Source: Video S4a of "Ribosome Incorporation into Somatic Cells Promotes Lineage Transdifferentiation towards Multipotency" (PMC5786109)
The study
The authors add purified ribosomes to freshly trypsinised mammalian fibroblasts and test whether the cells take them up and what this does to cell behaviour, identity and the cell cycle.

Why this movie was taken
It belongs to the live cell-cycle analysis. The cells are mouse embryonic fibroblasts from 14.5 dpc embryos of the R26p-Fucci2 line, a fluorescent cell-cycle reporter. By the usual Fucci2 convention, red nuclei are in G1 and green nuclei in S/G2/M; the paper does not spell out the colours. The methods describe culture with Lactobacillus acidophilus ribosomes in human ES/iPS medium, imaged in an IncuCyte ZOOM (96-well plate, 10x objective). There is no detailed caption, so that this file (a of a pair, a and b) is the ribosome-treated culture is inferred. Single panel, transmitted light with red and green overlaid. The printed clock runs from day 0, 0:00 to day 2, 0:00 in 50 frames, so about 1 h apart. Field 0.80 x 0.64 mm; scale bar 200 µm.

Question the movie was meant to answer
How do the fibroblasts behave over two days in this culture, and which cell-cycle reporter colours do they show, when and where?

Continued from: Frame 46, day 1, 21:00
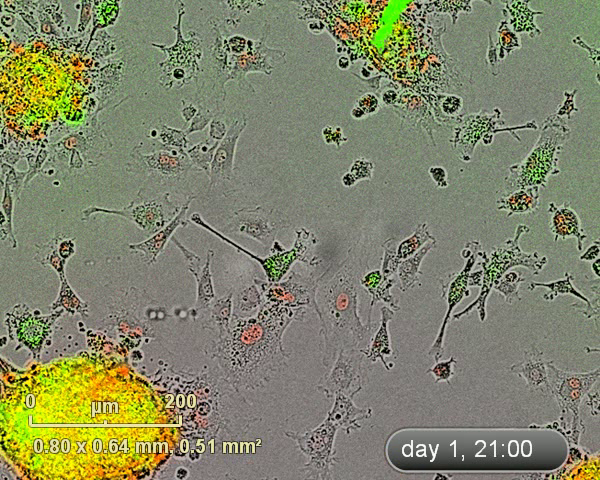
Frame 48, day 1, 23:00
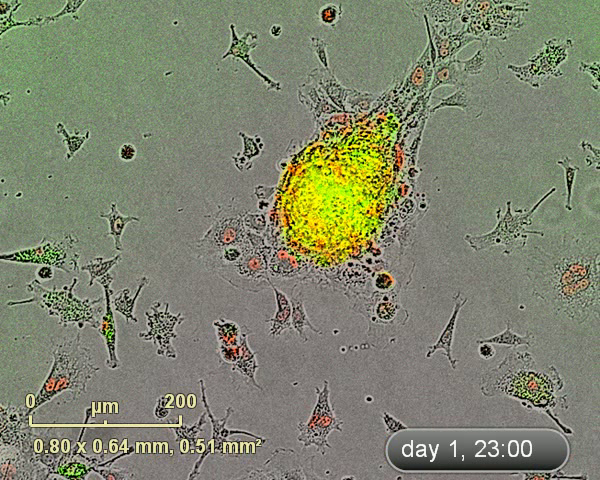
The fusing pair returns at 22:00, matched by its Cdt1-positive fan, and within an hour its two lobes merge into one pear-shaped mass. At 22:00 a notch still set the smaller lobe apart; by 23:00 the outline is nearly continuous, about 225 µm long and 160 µm wide, tapering into the fan. Cortical tension and cell rearrangement probably erase the waist, while fan traction delays full rounding.

Beside the fan, a branched Cdt1-positive cell reached out from the lobe on a stalk at 22:00. By 23:00 it has left that spot, and flat cells sit close against the mass. Loss of its outer adhesion and contractile retraction is likely, since a neighbouring spindle held its place.

The fan's two nuclei, recognisable since 8:00, still carry Cdt1 at 22:00, so these cells have not entered S phase for about 14 hours. The distant, very broad cell still holds its ring of Cdt1-positive nuclei or lobes, rearranged since 20:00, favouring a multinucleate cell of unseen origin. Where two stalked bodies with Geminin-channel granules stood at 20:00, one flat granular cell with the same small Cdt1-channel spot lies at 22:00 and 23:00. It was therefore probably one stretched cell that re-spread rather than a division, although a second cell could have left the view. No division is visible.

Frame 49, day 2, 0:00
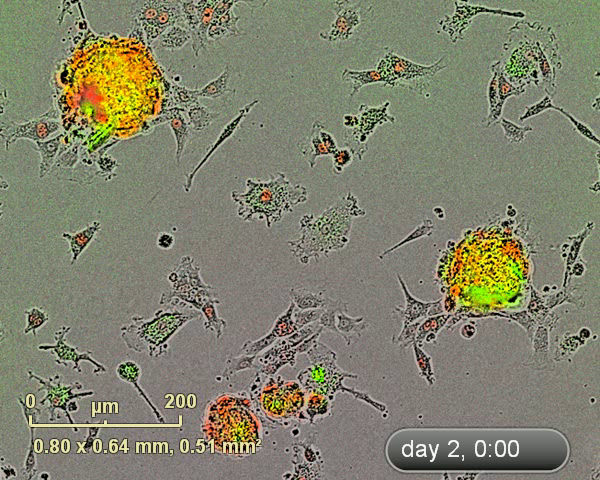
The fibroblasts end the two days still split between cohesive aggregates and substrate-gripping cells. The view has moved again, so the pear-shaped mass cannot be followed further. Two compact aggregates here, about 120–135 µm across, are ringed by stretched cells. A taut, concave cellular edge runs beneath one, suggesting contractile tension held by adhesions on both sides. Smaller, rounded clusters of about 50–75 µm show that aggregates have not all fused, probably because some lack close or linked neighbours.

Single oval Cdt1-positive nuclei still dominate the clear signal in flat cells, consistent with G1 arrest or quiescence. One spread cell beside the small clusters has a compact, bright Geminin-channel patch, a better S/G2/M candidate than the usual granules, though its nuclear outline is unclear. A round Geminin-channel cell with one long process could be entering mitosis, but retraction is equally plausible. I see no convincing division.

In the paired movie of this study the same kind of cells form a nearly continuous flat sheet by this time, with no compact aggregates. That supports reading this as the ribosome-treated culture. Cdt1-positive nuclei predominate there too, however, so the reporter pattern alone cannot be attributed to ribosomes.

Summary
The system is a contest between cell-cell cohesion and substrate traction. Trypsinised fibroblasts start round and mostly separate (day 0, 0:00), touch in clumps by 1:00 and pack into aggregates by 2:00, all in one region, before most can spread. By 8:00 two adhesive states coexist: compact aggregates, and spindle, star-shaped or flat cells gripping the substrate around them. Edge cells then build links between aggregates; one cord that formed at 13:00–14:00 probably lasted to 19:00 and was gone by 22:00.

Cohesion and traction also fuse aggregates. In one group, a pair stays about 400 µm apart between centres until 19:00, its gap narrows from about 170 to 100 µm (day 1, 2:00–8:00) and closes by 13:00, and it becomes one pear-shaped mass by 23:00, despite an anchorage failing around 20:00. In another, two large aggregates approach (day 0, 17:00–20:00), touch by day 1, 3:00, form a heart-shaped mass by 14:00 and a smooth oval by 21:00. A loose mat also draws in to a compact cluster (10:00–17:00). The reverse occurs too: the aggregate around a fluorescent fibre flattens into a mat by day 0, 23:00. Cadherins, integrins and actomyosin probably drive this, but none is labelled. The view jumps along the well, so only regions with matching landmarks give true histories.

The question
Partly answered. Behaviour is clear: rapid clustering (day 0, 0:00–2:00), mixed aggregated and spread states (from 8:00), bridging (14:00) and fusion of some aggregates (day 0, 21:00 to day 1, 23:00). In the paired movie, many cells spread within one to two hours, form a network by 12:00 and a nearly continuous flat sheet on day 1, without compact aggregates. This supports the inference that the present culture is the ribosome-treated one; in later work, ribosome-treated mouse adult fibroblasts clustered within 6 h while untreated cells stayed attached (PMC11240311). The paired culture starts at only about half the cell density, however, which could itself favour less clustering.

Reporter state is less clear. A scattered minority are strongly Geminin-positive at day 0, 0:00; later, spread cells with readable nuclei mostly carry Cdt1, and one pair of nuclei keeps it for about 14 hours (day 1, 8:00–22:00), suggesting G1 or quiescence. Cdt1-positive nuclei predominate in the paired culture as well, so no cell-cycle effect can be assigned to ribosomes from these movies. Aggregates show mixed signal throughout, uninterpretable because cells stack and autofluorescence is likely. A few Geminin candidates remain at day 2, 0:00. No division was convincing: the best candidate, two bodies joined by a stalk at day 1, 20:00, was probably a single cell again by 22:00. Hourly frames and jumping views could miss mitoses.

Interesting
1. Spread cells may pull aggregates together before cohesion fuses them. Two pairs approach across stretched or flat cells and then merge, while a strand elsewhere snaps and its cells recoil by about 90 µm (day 1, 19:00). A single cord did not suffice, since its pair stayed apart while it lasted. Confidence: moderate. Test: fixed-position imaging every few minutes, traction force microscopy, laser-cutting bridges, and blocking myosin II or cadherins.

2. Some broad, flat cells hold two or more Cdt1-positive nuclei. One keeps a ring of about four nuclei or lobes from at least day 1, 13:00 to 23:00 with no division. This could mean failed cytokinesis, cell fusion or existing polyploidy; overlap or nucleoli explain others. Confidence: moderate for multinucleation or lobing, low for its origin. Test: DNA, lamina and membrane stains with DNA-content measurement, and mixing differently labelled cells to detect fusion.

3. Geminin-channel granules in many spread cells lie around the nucleus, sometimes beside Cdt1 signal. Similar granular cells occur in the paired culture, so ribosome uptake is not needed to explain them; autofluorescent lysosomes are one candidate. Counting this channel would overestimate S/G2/M. Confidence: moderate for non-nuclear signal, low for its source. Test: reporter-negative cells with and without ribosomes, lysosome dye, labelled ribosomes and EdU.

